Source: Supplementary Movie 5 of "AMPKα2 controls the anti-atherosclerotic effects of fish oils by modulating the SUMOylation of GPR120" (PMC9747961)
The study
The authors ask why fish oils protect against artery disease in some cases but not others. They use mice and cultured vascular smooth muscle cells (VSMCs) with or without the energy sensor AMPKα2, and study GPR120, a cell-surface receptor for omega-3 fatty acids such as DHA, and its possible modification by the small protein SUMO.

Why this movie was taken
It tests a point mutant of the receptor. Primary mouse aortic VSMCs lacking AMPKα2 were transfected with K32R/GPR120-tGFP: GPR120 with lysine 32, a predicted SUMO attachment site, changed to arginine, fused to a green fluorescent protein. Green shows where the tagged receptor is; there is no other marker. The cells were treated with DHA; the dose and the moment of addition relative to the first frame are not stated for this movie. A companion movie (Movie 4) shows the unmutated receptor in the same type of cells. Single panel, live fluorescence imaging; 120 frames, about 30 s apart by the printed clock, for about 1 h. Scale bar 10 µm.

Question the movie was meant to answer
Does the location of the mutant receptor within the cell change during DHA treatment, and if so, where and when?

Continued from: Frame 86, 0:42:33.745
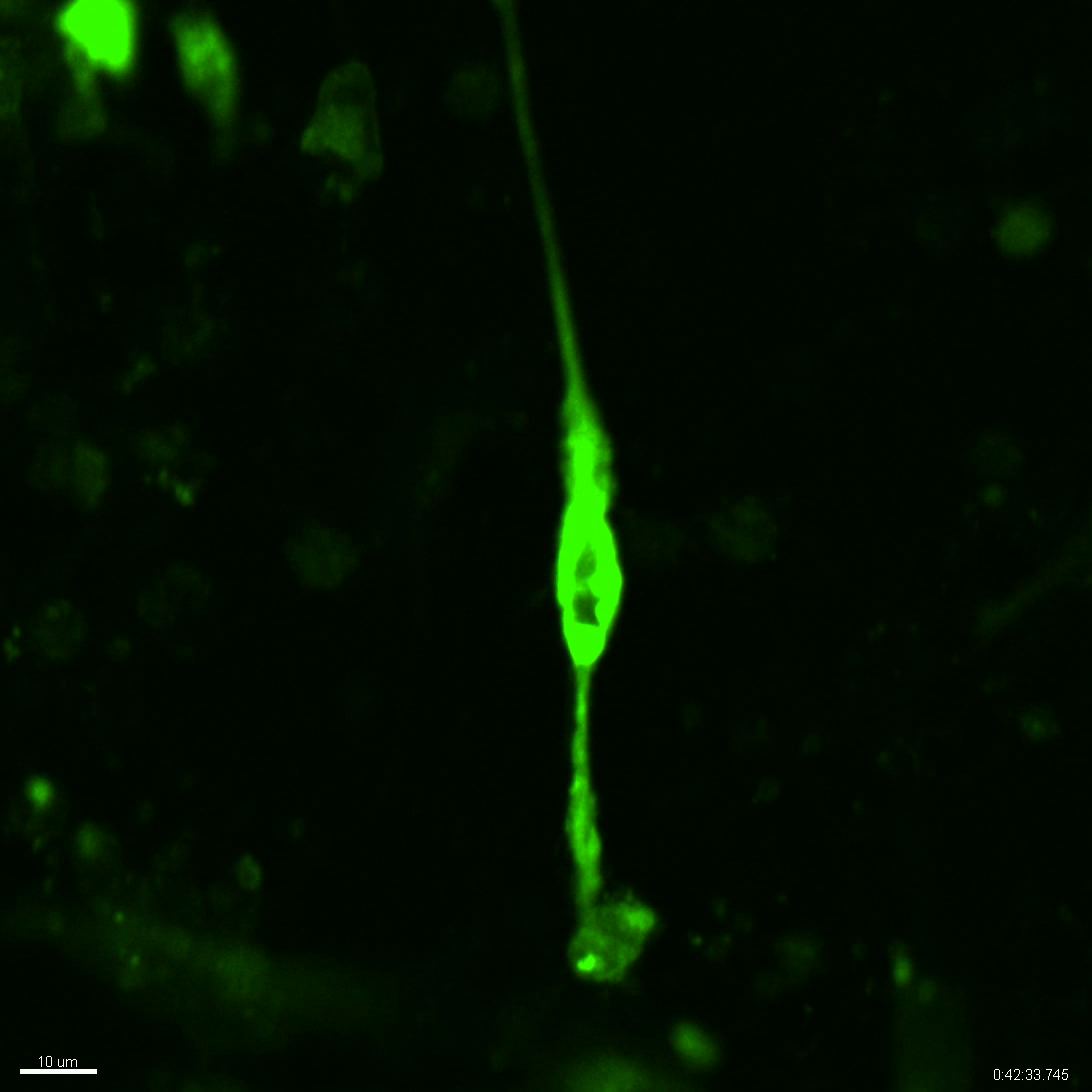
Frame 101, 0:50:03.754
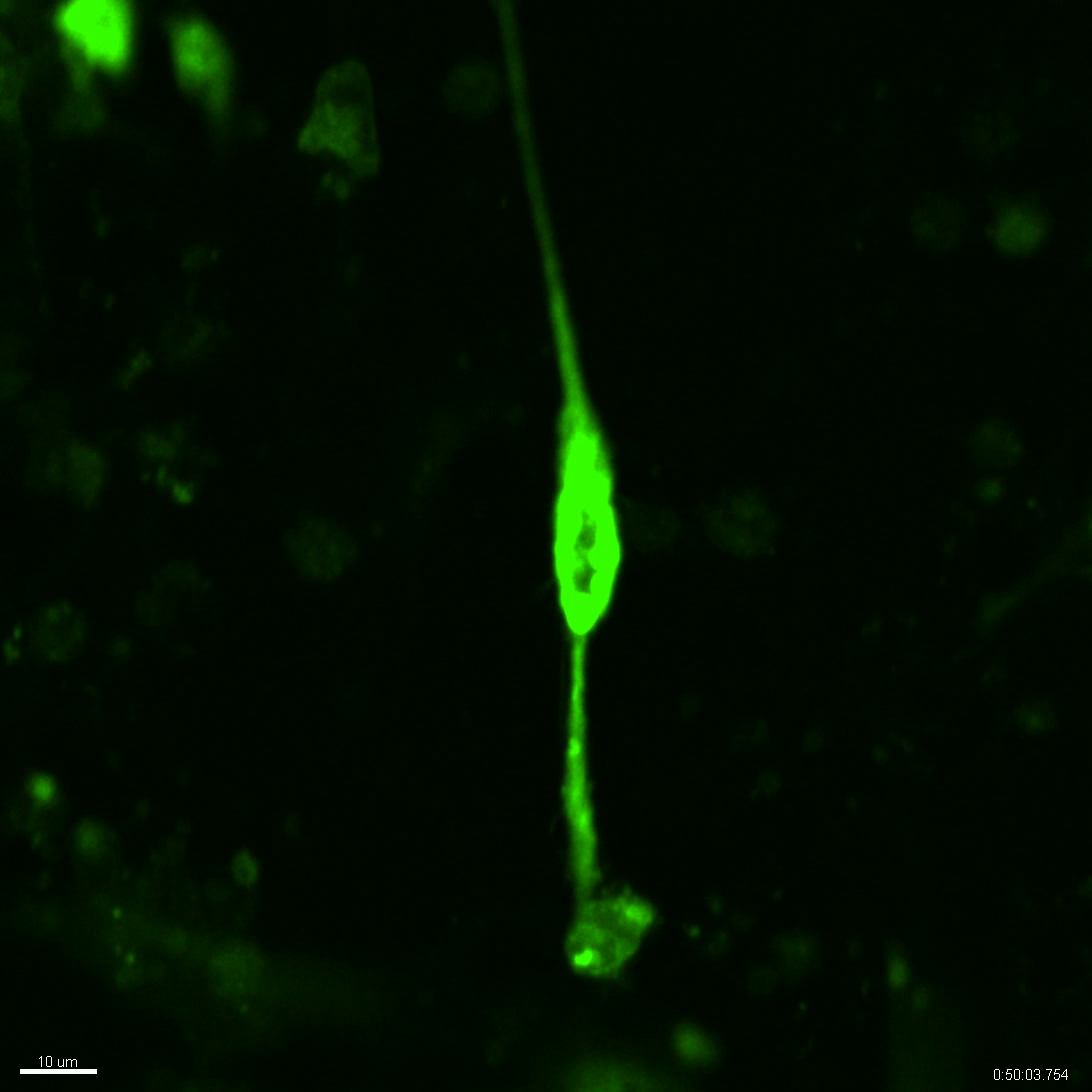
The smooth muscle cell keeps shortening, and the region around the presumed nucleus is now being carried toward the upper shoulder. The lower end of the body advances roughly 3.5–4 µm relative to the foot and neighbours, without a pause, at about 0.5 µm/min. The dark pockets move almost the same distance, while the shoulder stays nearly in place. The loss of length is therefore mainly between pockets and shoulder, where the neck fills in to leave one smooth spindle, probably through continued actomyosin contraction.

The foot still holds. A receptor-rich bead midway along the process travels inward at about the body's pace, whereas the stretch beside the foot moves by only about 1 µm or less. The process is thus lengthening and thinning mainly at its foot end, and the bead is probably dragged with the retracting part, though slow transport is possible.

The pockets shrink and their edges grow more jagged, as expected if receptor-rich membranes press around or over an indented nucleus. K32R receptor remains packed inside the body, with no resolved shift to or from the surface.

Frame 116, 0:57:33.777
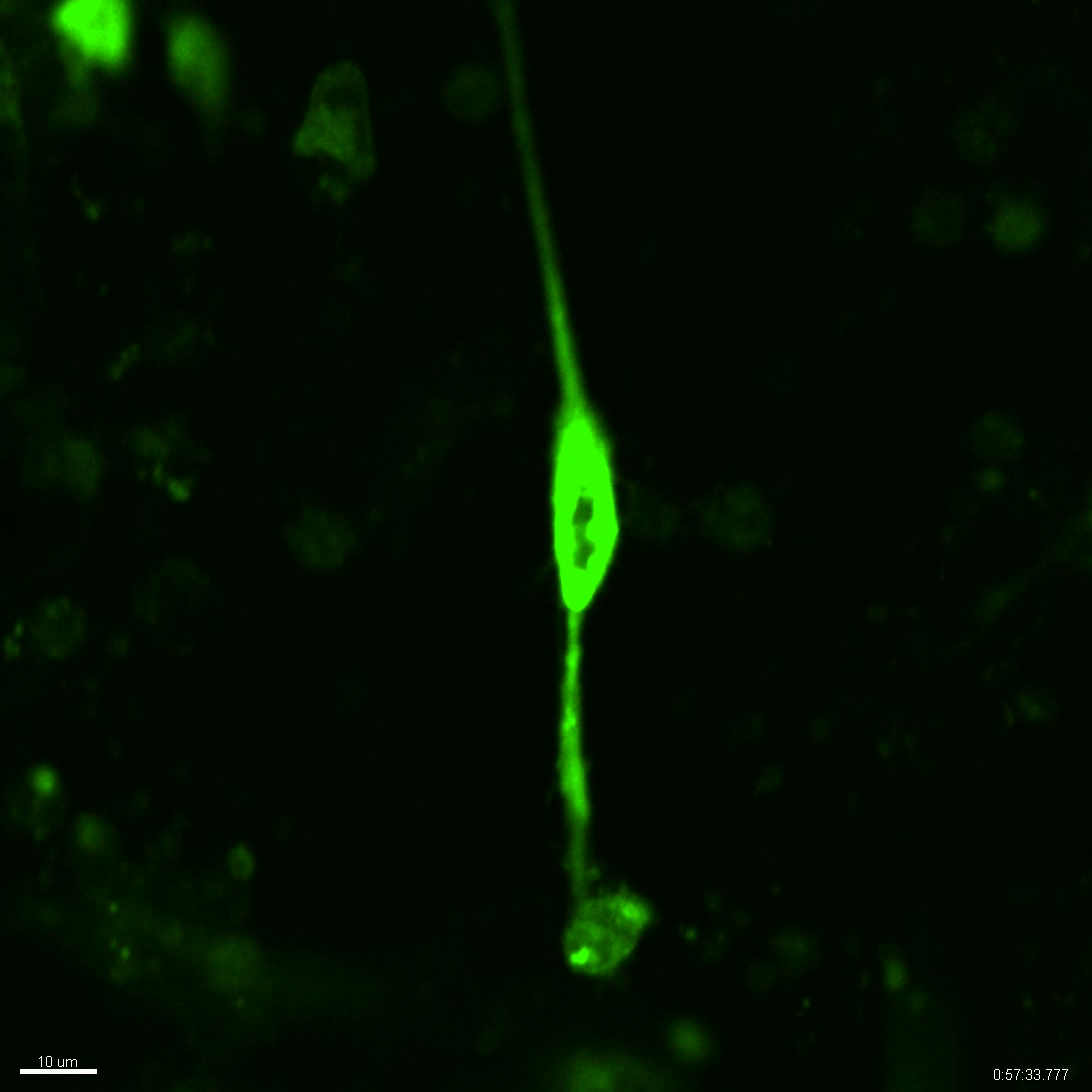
The smooth muscle cell continues to contract, but more slowly, and tension now seems to thin the process closest to its foot. Allowing for jitter, the lower end of the body and the dark pockets both move about 2 µm toward the upper shoulder, which stays nearly in place. The body becomes shorter, smoother and blunter at that shoulder without clearly widening.

The beaded, receptor-rich part of the process travels with the body, leaving a dimmer, thinner stretch of several micrometres beside the still-attached foot. Stretching with dragged membrane or cytoplasm explains this best, though inward transport could contribute.

The two pockets now look joined by a narrow dark gap, which favours one indented nucleus, although saturated signal hides its true edges. After almost an hour, K32R receptor has been compacted around this region, with no resolved internalization or surface delivery. Whether DHA, imaging stress or spontaneous contraction drives the shape change cannot be determined here.

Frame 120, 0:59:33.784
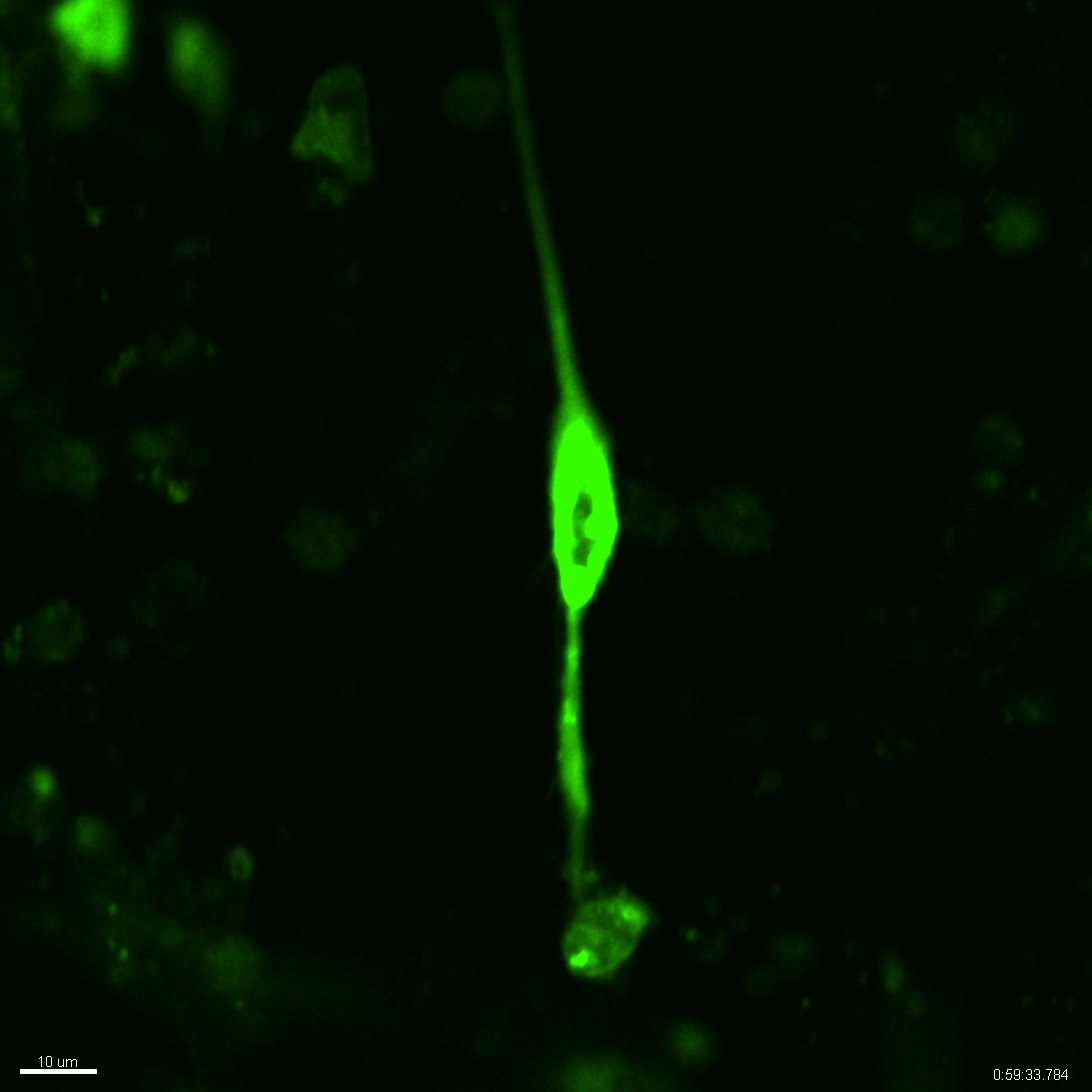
The smooth muscle cell ends the hour in a slow, nearly steady state, with K32R receptor still packed into the contracted body. Over these last two minutes, the lower end of the body and the receptor-rich part of the process move inward by about half a micrometre at most, barely more than the jitter. The foot stays attached and keeps its bright receptor spot. The dark pockets narrow slightly, as expected if receptor-rich membranes keep pressing over a nucleus, although signal saturation hides their edges.

Across the movie, the mutant receptor changes from a granular spread to a dense mass around the presumed nucleus. Much of the brightening and clumping came before about 27 min, when the body had lost only a few micrometres of length; most of the one-sided shortening came after. Crowding of receptor-bearing membranes can explain the later packing, but not by itself the earlier rise, which needs a thicker cell in the imaged plane, a focus shift or added fluorescent receptor. Saturation could also conceal real exchange with the surface. The movie therefore shows no clear internalization or surface delivery. Judging what losing lysine 32 does requires the unmutated receptor, a membrane marker and the time of DHA addition.

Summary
The system is an AMPKα2-lacking aortic smooth muscle cell in which K32R GPR120, a fatty-acid receptor, sits mostly on granular membranes, probably secretory and endosomal. At 0 min the receptor is spread along a spindle just under 60 µm long, with a round accumulation at its lower end. By 15 min discrete puncta and streaks border a dark region, probably the nucleus. From about 21 min they coarsen into dense clumps, and by 35 min they merge with the accumulation to nearly enclose the dark pockets.

The cell shortens from one end, probably by actomyosin contraction: a pull of about 2.5 µm in the first 7 min, a pause, slow movement from about 20 min, then sustained shortening of about 0.5–0.9 µm/min from about 28 to 53 min. The receptor-rich part of the lower process is drawn in with the body, leaving a thinning stretch to the anchored foot; the bridge beyond the foot parts at about 30–31 min. Receptor brightening and clumping mostly precede the shortening. Contraction then slows, leaving a spindle about 32 µm long by the same outline and 9 µm wide at 59.5 min.

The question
The movie answers this partly. The mutant receptor's distribution does change: granular along the body at 0 min, more punctate at 15 min, densely packed around the presumed nucleus by 35 min, and more compact at 50 and 59.5 min. From 7.5 to 27 min the body's summed signal rises about 1.5-fold while it loses only about 3 µm of length, so crowding by shortening cannot be the whole cause; thickening into the imaged plane, focus drift or added fluorescent receptor could contribute. Crowding can explain the later packing, as the body loses about 40% of its length. No frame resolves a plasma-membrane rim gaining or losing receptor, and saturation could hide real exchange. Internalization and surface delivery are therefore neither shown nor excluded. With the time of DHA addition unknown, the change cannot be assigned to DHA. Nor can it be assigned to lysine 32: in Movie 4, with unmutated receptor, one of three bright cells also draws in its long process by about 20 min and becomes a dense, saturated mass, while the other two stay spread.

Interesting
First, receptor brightening leads the main contraction, and contraction is one-sided: the lower end advances while the upper shoulder stays nearly still. I am confident of the order and movement, but not of the cause; uneven adhesion or local RhoA–myosin activity could explain the asymmetry. A volume dye with unsaturated Z-stacks would separate thickening from receptor gain, and ROCK inhibition with myosin and adhesion labels would test the pull.

Second, the round accumulation merges with the body's receptor mass by 35 min. It could be an overexpression aggregate, a vesicular compartment or a bleb; confidence in its identity is low. Photobleaching recovery, LAMP1 and aggresome markers, and electron microscopy of the same cell could distinguish these.

Third, faint spread neighbours lose their processes at about 25–30 min and some leave small rounded profiles, just as the main cell speeds up, so retraction might be culture-wide, from DHA, phototoxicity or stress. Confidence is moderate, because focus also drifts. A GPR120 agonist rounds macrophages in parallel with a Gq-dependent calcium rise (PMC7056993), so a receptor effect is conceivable; yet in Movie 2, also AMPKα2-lacking cells with DHA, the main cells keep their shape for an hour. Z-stacks with a membrane dye, calcium and viability markers, untransfected cells, and vehicle or lower-light controls would separate these.

